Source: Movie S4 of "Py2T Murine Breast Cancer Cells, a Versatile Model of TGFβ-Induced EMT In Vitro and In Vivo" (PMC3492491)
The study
The authors established Py2T from a breast tumour of an MMTV-PyMT transgenic mouse. They treat the cells with the growth factor TGFβ and examine their shape, marker proteins, migration and invasion in culture, and the tumours they form in mice.

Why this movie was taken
It shows the Py2T LT (long-term) subline, made by treating Py2T cells with TGFβ for at least 20 days and then keeping them in TGFβ-containing medium. The cells are on flat (2D) tissue culture plastic, for comparison with the same cells in a 3D Matrigel gel. A companion movie shows Py2T cells not treated with TGFβ. Single panel, greyscale transmitted light (phase-contrast-like), no fluorescent markers. The printed clock runs from day 0 to day 1, 3:00 (about 27 h); about 325 distinct frames imply roughly 5 min between images. Printed scale bar 200 µm. The microscope used for this movie is not stated.

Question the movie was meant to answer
What shapes do long-term TGFβ-treated cells take on plastic, and how do they move and relate to their neighbours over time?

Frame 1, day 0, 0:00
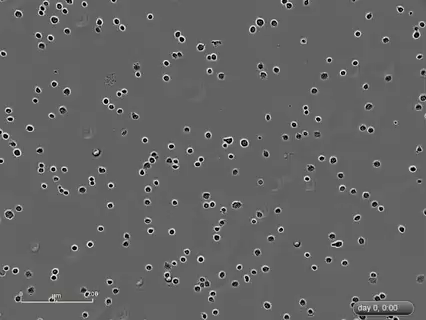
These are Py2T LT cells, mouse mammary tumour cells kept in TGFβ for at least 20 days. In epithelia generally, E-cadherin junctions and a cortical actin belt hold cells in cohesive sheets. Sustained TGFβ signalling through Smads and other pathways can drive an epithelial-mesenchymal transition, in which junctions are lost and actin reorganises into stress fibres and protrusions anchored by integrin adhesions. The movie asks what that long exposure does to shape, movement and contact between neighbours on stiff, flat plastic; with no fluorescent markers, it can show behaviour but not which molecules cause it.

At the start, the cells look freshly plated and not yet spread. Nearly all are compact spheres, roughly 12 to 20 µm across, whose thickness gives them a bright phase halo. Cortical tension probably still dominates because integrin adhesions have not yet built enough traction to flatten them. They sit mostly singly, with some touching pairs and short rows, which probably reflect how they settled rather than true junctions. A rare cell has already drawn out into a teardrop with one short process, and a few faint, granular bodies may be early spreaders or dying cells. Roundness here therefore says little about epithelial or mesenchymal state; that should emerge as they attach.

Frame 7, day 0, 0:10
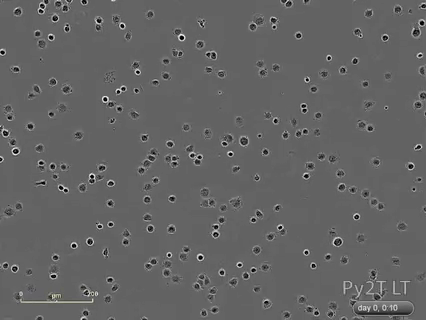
The Py2T LT cells are switching from settling to active spreading, and within about ten minutes many have begun to flatten onto the plastic. Halos fade as cells thin, their bodies turn broader and granular, and short, ragged projections ring their edges. Neighbouring cells that stay compact and bright argue against a simple focus shift. The ring of projections suggests roughly isotropic spreading, probably by actin-driven filopodia and small lamellipodia forming new integrin adhesions, with no front or rear chosen yet; some blebbing cannot be excluded at this magnification. The uneven timing probably reflects when each cell landed: several blurred, floating bodies have gone, and new round cells have appeared on empty plastic.

The granular look of so many spreading cells supports the early-spreader reading of at least some faint bodies noted before. The teardrop cell near the lower right is now round, so its elongation was not stable polarity. Touching cells spread without visibly merging into sheets.

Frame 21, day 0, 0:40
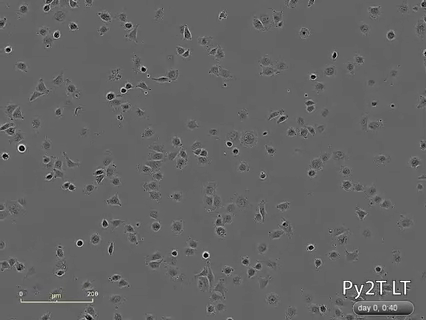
The Py2T LT cells are now breaking symmetry: many have replaced the all-round fringe of projections with a few pulled-out corners, becoming triangles, wedges or short spindles. In one pair in the upper left, this change happens mostly between 0:15 and 0:30 and then holds, suggesting anchored tips under tension. Probably protrusion narrows to a few sites where integrin adhesions mature, while actomyosin contraction pulls in the edges between them. Others are still spreading evenly, including a large central cell now flattened into a disc, and a minority remain round and bright.

This is shape change more than migration, since cells that stayed round all shift together, as stage drift would produce. Touching cells, such as the row left of centre, flatten side by side with visible boundaries; that may be crowding rather than adhesion. A dumbbell-shaped cell on the left retracted, again showing that early elongation can be transient. One granular cluster in the upper left has not spread, so it is probably a dying cell or fragments rather than an early spreader.

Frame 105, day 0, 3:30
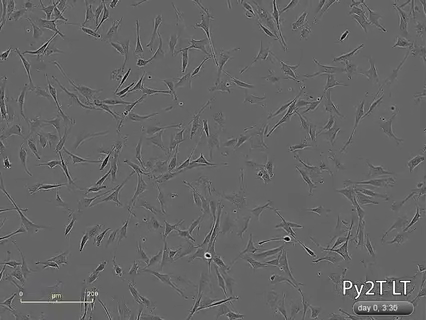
The Py2T LT cells have turned their corners into long protrusions, and most are now spindles or three-pointed stars, many about 60-120 µm from tip to tip. Elongation is obvious by about 2:05 and then is mostly refined. A triangular cell left of centre stretches into a tripod, which fits leading tips gripping through integrin adhesions while contractile actin bundles, probably stress fibres, narrow the body.

Neighbours align side by side or touch tip to tip, yet gaps remain and no smooth-edged islands form. Near that tripod, a spindle's thin process reaches a lower cell by about 1:50, stretches with it for roughly an hour, then lets go by about 3:05, and the spindle shortens as if released from tension. The contact carried load but did not last. The behaviour is mesenchymal-like, but the movie cannot show whether E-cadherin is lost.

To the right, a spread, angular cell rounds up by about 2:20, is two touching spheres at 2:35 and two flattened cells by about 3:00, the complete sequence of a division. One cell low in the centre stays round throughout, too long for ordinary mitosis; it may be unattached, arrested or dying.

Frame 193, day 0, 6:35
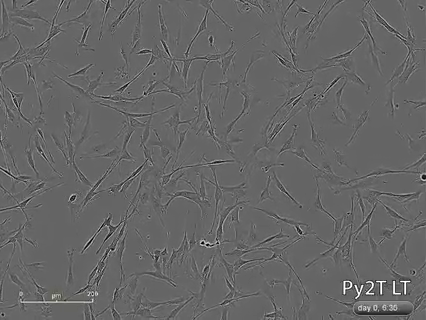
The Py2T LT cells are now migrating, dividing and rearranging, and the scattered spindles are becoming loose, aligned streams. In the lower left, separate cells converge from about 4:30 to 5:40 into a narrow diagonal band that persists. Side-by-side crowding and contact guidance probably orient them, perhaps with matrix they deposit. Bodies stay individually outlined and open plastic remains, so this is association without a closed sheet. A triangular cell near the centre becomes a slender spindle by 4:30 and keeps that axis, probably under actomyosin tension between anchored ends.

Division is clear beside these streams. Low in the right half, a cell rounds at 3:35 while keeping one long process and splits along that process by 4:05. The tether-side daughter elongates within about 15 minutes, but its sister stays compact for over an hour, probably because only one inherited attachments. Near the lower-left band and further right, two cells round at about 6:00, are doublets by 6:20 and are flattening by 6:35.

The persistently round cell low in the centre finally attaches, stretching by about 4:50 and becoming star-shaped by 5:10, which argues against permanent arrest or completed death. A body there then contracts from about 6:10 into a bright sphere and is a beaded pair by 6:35, probably its own division, although blebbing death is not excluded.

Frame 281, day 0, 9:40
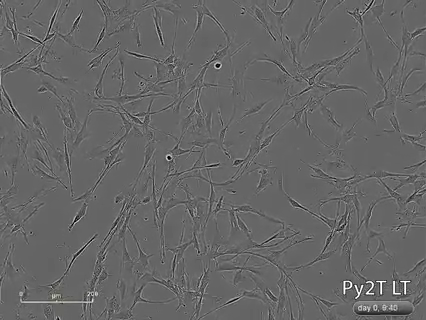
The Py2T LT cells keep migrating, exchanging contacts and dividing within their loose network. Beside the lower-left diagonal band, a dark spindle loses its bridge to an upper neighbour by about 7:35, pulls in its upper end and is shortest near 8:50, then meets the tip of a cell below it by about 9:20. At 9:40 the two form one continuous end-to-end strand about 150 µm long, although the spindle itself is only about 85 µm. That fits repeated grip and actomyosin-driven release, with contacts that yield to traction and are replaced. The band itself persists as cells slide along it.

Next to that spindle, a compact, mostly round cell travels about 110 µm down the open gap and part of the way back over three hours, then stretches into a spindle by 9:40 without dividing. Roundness alone therefore does not prove mitosis; it was probably weakly attached, or was pulled along thin processes. In the upper right, spindles meet from about 8:10 at a star-shaped node linking streams, yet remain separately outlined.

The beaded pair from 6:35 becomes two compact cells that separate by 7:35, so it was a division. Nearby a sphere at 8:00 is a doublet at 8:10 and spread by 8:30. Near the centre another cell rounds by 9:00 and cleaves by 9:10; one daughter flattens while the other is still round at 9:40. A new sphere in the upper centre has not yet split.

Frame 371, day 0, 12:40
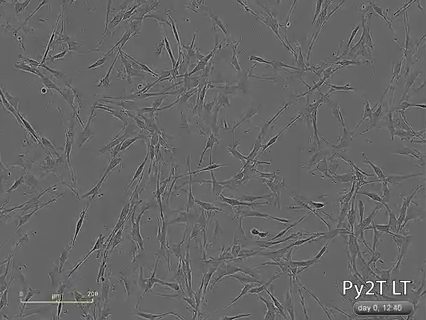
The Py2T LT cells now combine division, an apparent death and constant remodelling of their network, which still has not closed into a sheet. The clearest division is low in the centre: a spindle shortens from about 12:00, is a sphere by 12:15 and a tight dumbbell by 12:40, as expected when cortical tension lifts a mitotic cell and an actomyosin ring pinches it. The upper-centre sphere from 9:40 splits by 9:50, and by about 10:10 its daughters lie in line with a stream; the other round cell, a newborn daughter, flattens over the same period.

In the upper left, a small triangular cell beside a stream behaves differently. It rounds by about 10:50, breaks into a cluster of bright beads at 11:05, then condenses by 11:30 into a small sphere that stays inert to 12:40. Blebbing and condensation without daughters suggest apoptosis, which TGFβ can promote alongside EMT in mammary epithelial cells [PMC6167826], though no death marker is shown here.

Meanwhile one dark spindle near the centre barely shifts for three hours, probably held by stable adhesions, while an arched neighbour bordering an open gap below it loses its shape by 12:40. The lower-left band persists, but the upper-right node's arms rearrange. Mesenchymal-like shape and proliferation therefore coexist here, with contacts that form and yield.

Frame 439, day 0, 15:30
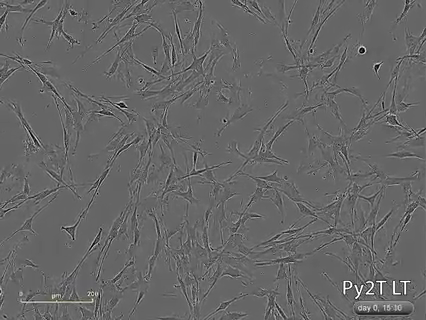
Cell division is now the most obvious activity, and the Py2T LT cells return to mesenchymal-like shapes soon after it. The blurred clock probably reads 15:10. The low-central dumbbell from 12:40 is gone by about 13:10, with spindles lying where it was, so its daughters probably respread within half an hour. Left of there, a cell rounds from about 13:10, becomes a doublet by 13:35, then gives way to a long spindle by about 14:00. Just below the dark central spindle, a cell rounds at 13:45 while keeping one thin process, cleaves along it by 13:55, and within about five minutes the near daughter has elongated up that tether while its sister stays round until about 14:10. Such tethers may preserve adhesion and orientation during mitosis. Further doublets near 14:30 likewise give way to elongated cells, and one at the lower left flattens within about ten minutes. TGFβ usually restrains growth in normal epithelia, so these tumour cells probably tolerate or bypass that brake.

The dark central spindle stays anchored while neighbours divide. On the left, cells line up end to end, the last broadening into a wedge, and gaps remain. The inert upper-left sphere fades to a small residue by about 13:40, which supports death rather than slow mitosis.

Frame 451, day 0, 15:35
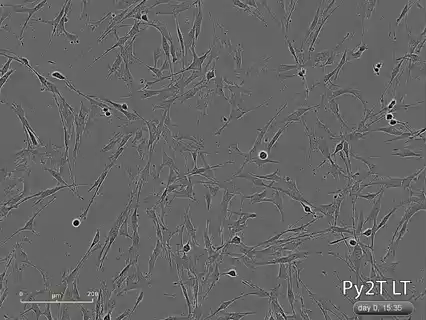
The Py2T LT cells are entering a burst of mitosis: over about 25 minutes the number of compact, bright-edged bodies in the field roughly doubles. Beside the upper-right gap, a bright sphere splits into a doublet that is already flattening, and the small teardrop cell below it rounds, then splits. Near the top left, another cell rounds and pairs off within about 15 minutes, and one at the right edge also becomes a doublet.

The wedge ending the left-hand chain and a spread cell right of centre pull in to spheres within about 10 minutes, while neighbours keep their shape. Cortical actomyosin tension probably rises as integrin adhesions dismantle. Both are probably mitotic, but neither has yet split. Other cells are only partly contracted, and could be entering mitosis or just retracting. Replating may have partly synchronised their cycles; a shared stress is possible, but the doublets favour division. The surrounding network holds, still open.

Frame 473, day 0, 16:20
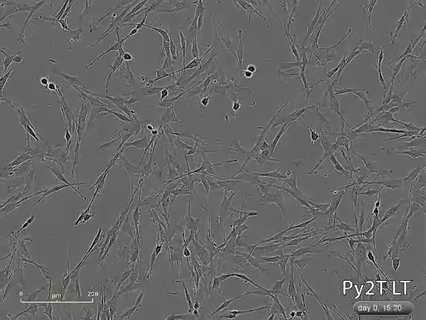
The Py2T LT cells are completing the mitoses they began earlier, while others enter division. The sphere right of centre and the former wedge ending the left-hand chain both become doublets by about 15:45, and their daughters have flattened by 16:20, confirming that these contractions were mitotic. Splitting is quick, with a few minutes from sphere to dumbbell, and respreading takes roughly 10-35 minutes, probably as cortical tension falls and integrin adhesions rebuild. Low in the centre, a doublet at 15:55 draws out along its division axis into a slender arch.

Several cells divide without becoming full spheres: a teardrop cell beside the right-hand network keeps a process, pairs off by 16:10 and is already spindle-like at 16:20. Retained attachments probably help daughters regain the parental axis.

A new doublet lies in the upper centre, so the burst continues. This repeated outcome weakens the stress explanation. Around the dividing cells, the spindles stay loosely linked and the gaps stay open.

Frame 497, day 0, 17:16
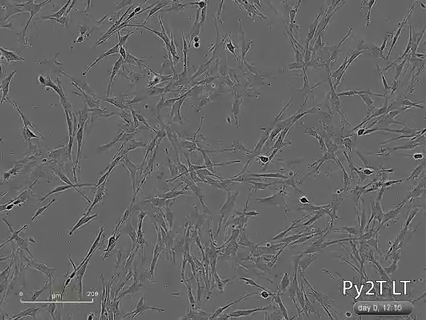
The Py2T LT cells keep dividing, and their daughters are now spreading into open plastic. At the upper gap, the 16:20 doublet flattens within about ten minutes; two teardrop cells below it split, and their products become broad, thin and granular before any spindle shape returns. This two-step recovery probably reflects all-round lamellipodial spreading first, with polarity rebuilt later.

Above them, a cell rounds by about 16:40, stays spherical for roughly 15-20 minutes, then pairs off by 17:00, in keeping with spindle assembly taking longer than cleavage. At the tip of the left-hand stream, two adjacent round cells become a chain of about four by 16:38, two neighbouring divisions, then flatten back into the stream by about 17:16.

Low in the centre, a separate cell at the arch's left foot rounds by about 16:35 and pairs off by 16:45. The arch lets go at that foot but its daughters persist as a spindle still stretched to the right, so one cell's mitotic release of its adhesions probably removes an anchor for its neighbours. Fresh rounding right of centre shows the burst continuing, while the spindle network stays open.

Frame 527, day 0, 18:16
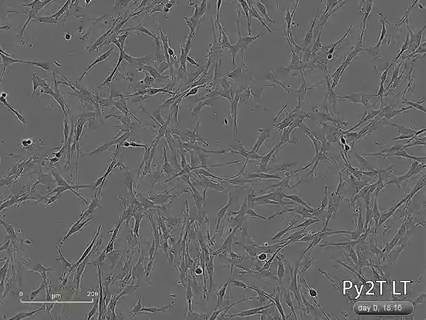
The Py2T LT cells are still dividing in numbers, but their daughters recover at very different speeds. Beside the left-hand gap, a spread cell rounds by 17:26 and pairs off by 17:36, yet its daughters are still compact 40 minutes later, beyond the 10-35 minutes I gave for respreading. In the upper left, another pair at 17:46 is drawn out by 17:56 and a slender spindle by 18:06. Retained adhesions probably make the difference: just right of the left-hand stream, a tethered cell divides by 17:56, and by 18:16 the daughter on the tether side has elongated along it while its sister stays round. Slow daughters could also be stressed.

The tip of the left-hand stream opens from a rounded knob into a broad fan, probably a new lamellipodium facing the open plastic. At the stream's lower end a cell rounds, splits by 18:06 and begins flattening. Three fresh round cells low in the field may be next, while the network remains loosely linked, with gaps.

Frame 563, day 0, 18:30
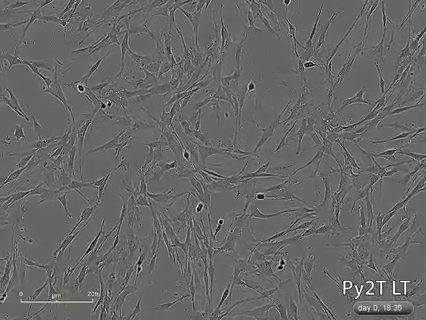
The Py2T LT cells keep cycling through division and respreading, and the slow daughters now prove viable. The blurred clock probably reads 19:30, since it passes 18:40 and 18:50 on the way. The pair beside the left-hand gap draws into a dark wedge by about 18:50, then at least one cell flattens into a small star by 19:30. That favours slow reattachment over death, with few neighbours or retained adhesions to pull against.

Divisions also cluster among touching cells. Left of centre, a sphere pairs off by 18:40, and by about 18:47 a spindle just above it contracts against the new pair, making a row of three. The first two daughters flatten by about 19:05, while the third body cleaves in turn by 19:10 and its daughters flatten by about 19:30. Two abutting mitoses half an hour apart probably reflect similar cycle stages rather than one slow daughter. Below, another cell rounds, cleaves and flattens from about 18:50 to 19:20. Nearby, a spindle shortens around 19:00, then divides with its daughters roughly along its former long axis, so retained adhesions may guide the mitotic spindle. Of the three round cells at 18:16, two visibly pair off.

New round cells and doublets keep appearing, yet the aligned streams remain loose and gaps stay open.

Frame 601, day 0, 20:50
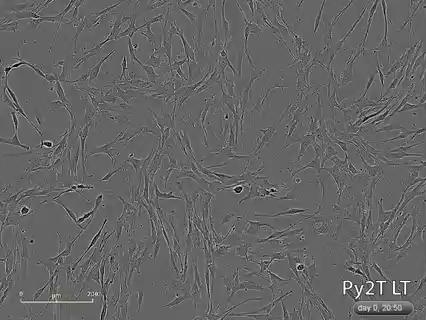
Many Py2T LT daughters now rebuild an elongated shape soon after division, often along edges or streams already there. At the upper corner of the left-hand gap, a cell is round by 20:25, pairs off by 20:35, and by 20:50 dark, drawn-out cells form an arch along the gap's border. Such fast respreading probably uses leftover adhesions, with the curve set by tension between anchored ends. Below, the small star appears to have stretched into a spindle with a broad foot, supporting slow recovery rather than death.

In the lower-right stream, a cell contracts from about 20:00, becomes paired bodies with processes still attached by 20:25, then merges back into the stream. Right of centre, the 19:30 sphere cleaves by 19:40 and its daughters are flat and granular by 20:00.

Fresh spheres remain at 20:50, so proliferation continues, though whether they will divide is not yet visible. The added cells lengthen and rearrange the loose network without closing its gaps.

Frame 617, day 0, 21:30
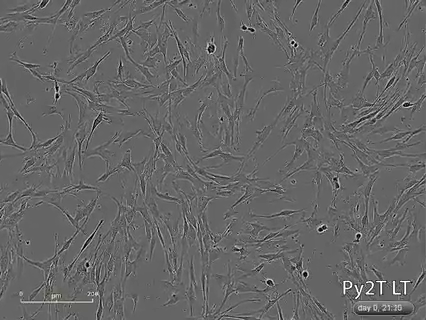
The Py2T LT cells finish one set of divisions as others begin, and the blurred clock probably reads 21:20, making this about 30 minutes. At least two of the fresh spheres from 20:50 prove mitotic. The one below the left-hand gap pairs off by 21:00 and is drawn into a spindle along the gap's lower edge by 21:15; the lower-left one also pairs off by 21:00 and flattens by 21:15. Daughters next to anchored neighbours probably recover quickly by reusing existing adhesions.

In the upper centre a teardrop cell rounds by 21:15, then cleaves. On the gap's right border a cell contracts and becomes a stacked pair, still strung between processes. Other doublets and spheres appear to the right.

The arch from 20:50 parts at its upper left corner by about 20:56, between its two newborn sisters: one stays with the left border and the other is drawn out along the upper arm. Traction from opposite sides probably separated them, so division here feeds two different streams instead of leaving a joined pair. Below, a dark bent pair of daughters, compact at 20:45, flattens broadly, while the adjacent long spindle barely changes. Proliferation adds cells, but contacts still yield and gaps remain.

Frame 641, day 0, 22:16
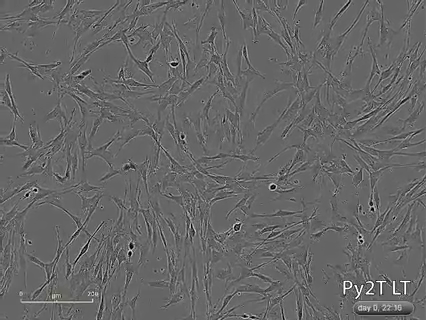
The Py2T LT cells are dividing in another cluster, and how far each one rounds up seems to depend on its shape and attachments. Below the left-centre gap, a three-pointed cell is still spread at about 21:38, is a sphere about five minutes later, pairs off by about 22:03 and is flattening by 22:16. In contrast, two spindles in the central streams only thicken into ovals, then appear as paired dark bodies in line with the stream and merge back into it. Residual integrin adhesions at their tips probably limit rounding and orient the mitotic spindle, as in some other elongated cells, so daughters lengthen the stream.

Memory of the axis also survives fuller rounding: an upper-left spindle contracts, cleaves by 21:56, and its daughters lie roughly along its former diagonal by 22:16. The upper-centre sphere from 21:30 splits by 21:46 and its products are star-like by about 22:06. Fresh round cells and doublets remain, and the gaps persist, so continued proliferation has not produced a cohesive sheet.

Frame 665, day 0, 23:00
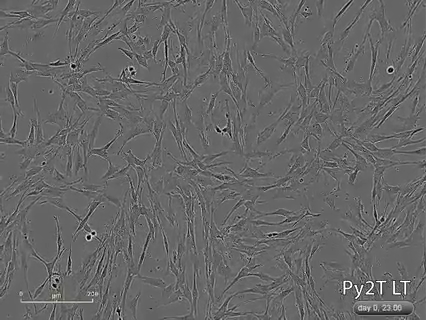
The Py2T LT cells are still dividing in local clusters, and even a firmly stretched spindle can be dismantled quickly for mitosis. The long spindle beside the lower-left gap, steady at 21:30, shortens to a teardrop by about 22:30, becomes a sphere within another 10 minutes and is a doublet by 22:50. Its elongation is therefore reversible, probably as adhesions disassemble and cortical tension rises. Its daughters are still compact at 23:00.

To its right, another pair recovers far faster: a doublet at about 22:40 is drawn into a slender strand about 10 minutes later, in line with the arch above. Retraction fibres left attached during rounding, or pull from that arch, may explain the difference.

Three neighbouring cells in the upper left divide almost together, and the two spheres from 22:16 cleave and flatten. In the central stream, a spindle again thickens, splits in line and merges back. A sphere at the upper right stays round for about 20 minutes without visibly splitting. Gaps still persist.

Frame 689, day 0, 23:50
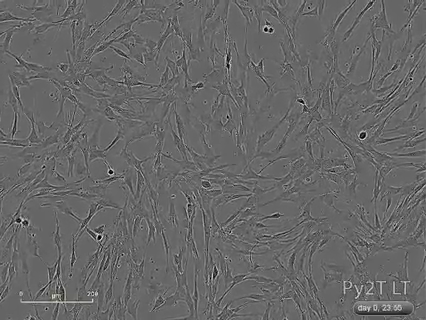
The Py2T LT cells continue to divide across the network, and the upper-right sphere I left unresolved proves mitotic: it is a doublet by 23:10, and its products are drawn out along the stream by about 23:30. About 25-30 minutes of rounding before the split fits time spent assembling and aligning a mitotic spindle rather than a stalled or dying cell. Two other spheres, near the lower-left edge and in the upper centre, also hold their shape before becoming doublets by the current frame.

In the lower-right stream, a cell shortens by 23:10, splits along the stream by 23:30 and has merged back into it soon after. In contrast, the lower-left pair from 22:50 is still recovering about an hour later, one daughter lengthening while the other stays compact. Local traction and leftover adhesions probably set this pace.

Below the left-centre gap, a bent cell gathers into a sphere on persistent thin processes but has not split. The surrounding spindles stay aligned, and gaps remain.

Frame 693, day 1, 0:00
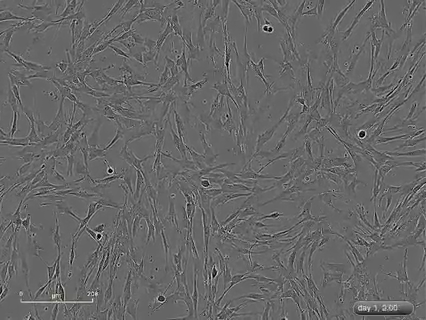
The Py2T LT cells show how abruptly mitotic shape changes run, because the surrounding network barely moves over this interval, which is probably only about 5 minutes. The doublet near the lower-left edge has lost its halos, and its daughters are already angular and pulled out toward the adjoining stream. Its upper-centre counterpart, sitting in a gap with little contact, stays as two compact spheres. The two may have cleaved at slightly different times, but the contrast again suggests that leftover adhesions and nearby traction speed respreading.

Low in the centre, a spread, angular cell gathers into a sphere with thin processes still extended, probably retraction fibres left as adhesions release and cortical tension rises. It is probably entering mitosis, though it has not split. The sphere on processes below the left-centre gap and the one on the right also remain undivided. Above the centre, a compact dark body stretches back along its neighbours, but its origin in a division is unclear.

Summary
Py2T LT cells attach, polarise, migrate and proliferate on plastic without visibly forming a cohesive sheet. They begin as rounded, freshly settled spheres (0:00) and spread all round within about 10 minutes. By 0:40 many have narrowed protrusion to a few corners, and by 3:30 most are spindles or three-pointed stars. Integrin adhesions at the tips, working against actomyosin contraction, probably produce this stretch; neither is labelled here.

From about 4:30 the cells gather into aligned streams, and by 9:40 these form a loose network whose contacts form, yield and re-form. Mitoses are followed from about 2:20 onward; from about 15:30 the number of compact, bright-edged bodies roughly doubles and stays high. Cells round up, cleave within minutes and usually respread within 10-35 minutes, although isolated daughters can take an hour or more. Daughters often return to the parental axis or rejoin a stream. One cell rounds, beads and fades between 10:50 and 13:40, probably by dying. By the last frame (blurred clock, day 1, 0:00, about 24 h) the field is more crowded, but gaps remain and division continues.

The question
The movie answers clearly for shape and partly for movement and neighbour relations. Attached cells become elongated spindles and stars (3:30, 9:40), interrupted mainly by mitotic rounding, occasional rounding without division (7:00-9:30) and transient broad or fan-like spreading (18:16). They extend, retract and slide, converging into streams between about 4:30 and 5:40. Neighbours align side by side or tip to tip yet stay individually outlined; bridges part (3:05, 7:35), and no closed islands or sheet appear by the end.

In the companion movie, untreated Py2T cells start in clumps, are still mostly round at 2:00, and then spread as shorter, packed cells that form a nearly continuous layer within about 12 h. That contrast fits loss of cohesion in Py2T LT, but the untreated field began with over twice as many cells, and untreated Py2T cells are themselves reported to be partly through an EMT [PMC6092323]. This movie therefore shows mesenchymal-like behaviour, not how much of it TGFβ causes. Without tracking, speed and persistence are unmeasured; without markers, loss of E-cadherin is untested; the 3D comparison requires the Matrigel movie.

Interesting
First, stretched cells often divide while still tethered, and daughters realign with the parental axis; when only one daughter keeps the tether, it elongates first (4:05, 13:55, 18:16). Residual adhesions may store polarity through mitosis, and elsewhere daughters do respread along retraction fibres into the mother's footprint [PMC7614879]. However, spindles can also align with the former long axis through a chromatin-driven cortical pattern that needs no adhesive memory [PMC7521479]. I am fairly confident of the pattern, less of the cause. Imaging integrin β1, actin and tubulin live, then cutting tethers by laser, would separate these.

Second, many cells divide around 15:30-16:20 despite continuous TGFβ. They may tolerate its usual growth restraint, with replating partly synchronising them. Division is certain; synchrony is tentative, because cell numbers also rise. Mitoses per cell should be counted with a FUCCI reporter, with and without TGFβ or a receptor inhibitor.

Third, cells order into streams and line gap edges (9:40, 20:50) without obvious stable junctions; even newborn sisters spanning a gap edge pull apart within minutes (20:56). Crowding, contact guidance or deposited matrix could align them. The alignment is clear, the mechanism a guess. Measuring orientation against density, staining fibronectin, and replating cells on decellularised matrix would separate these.

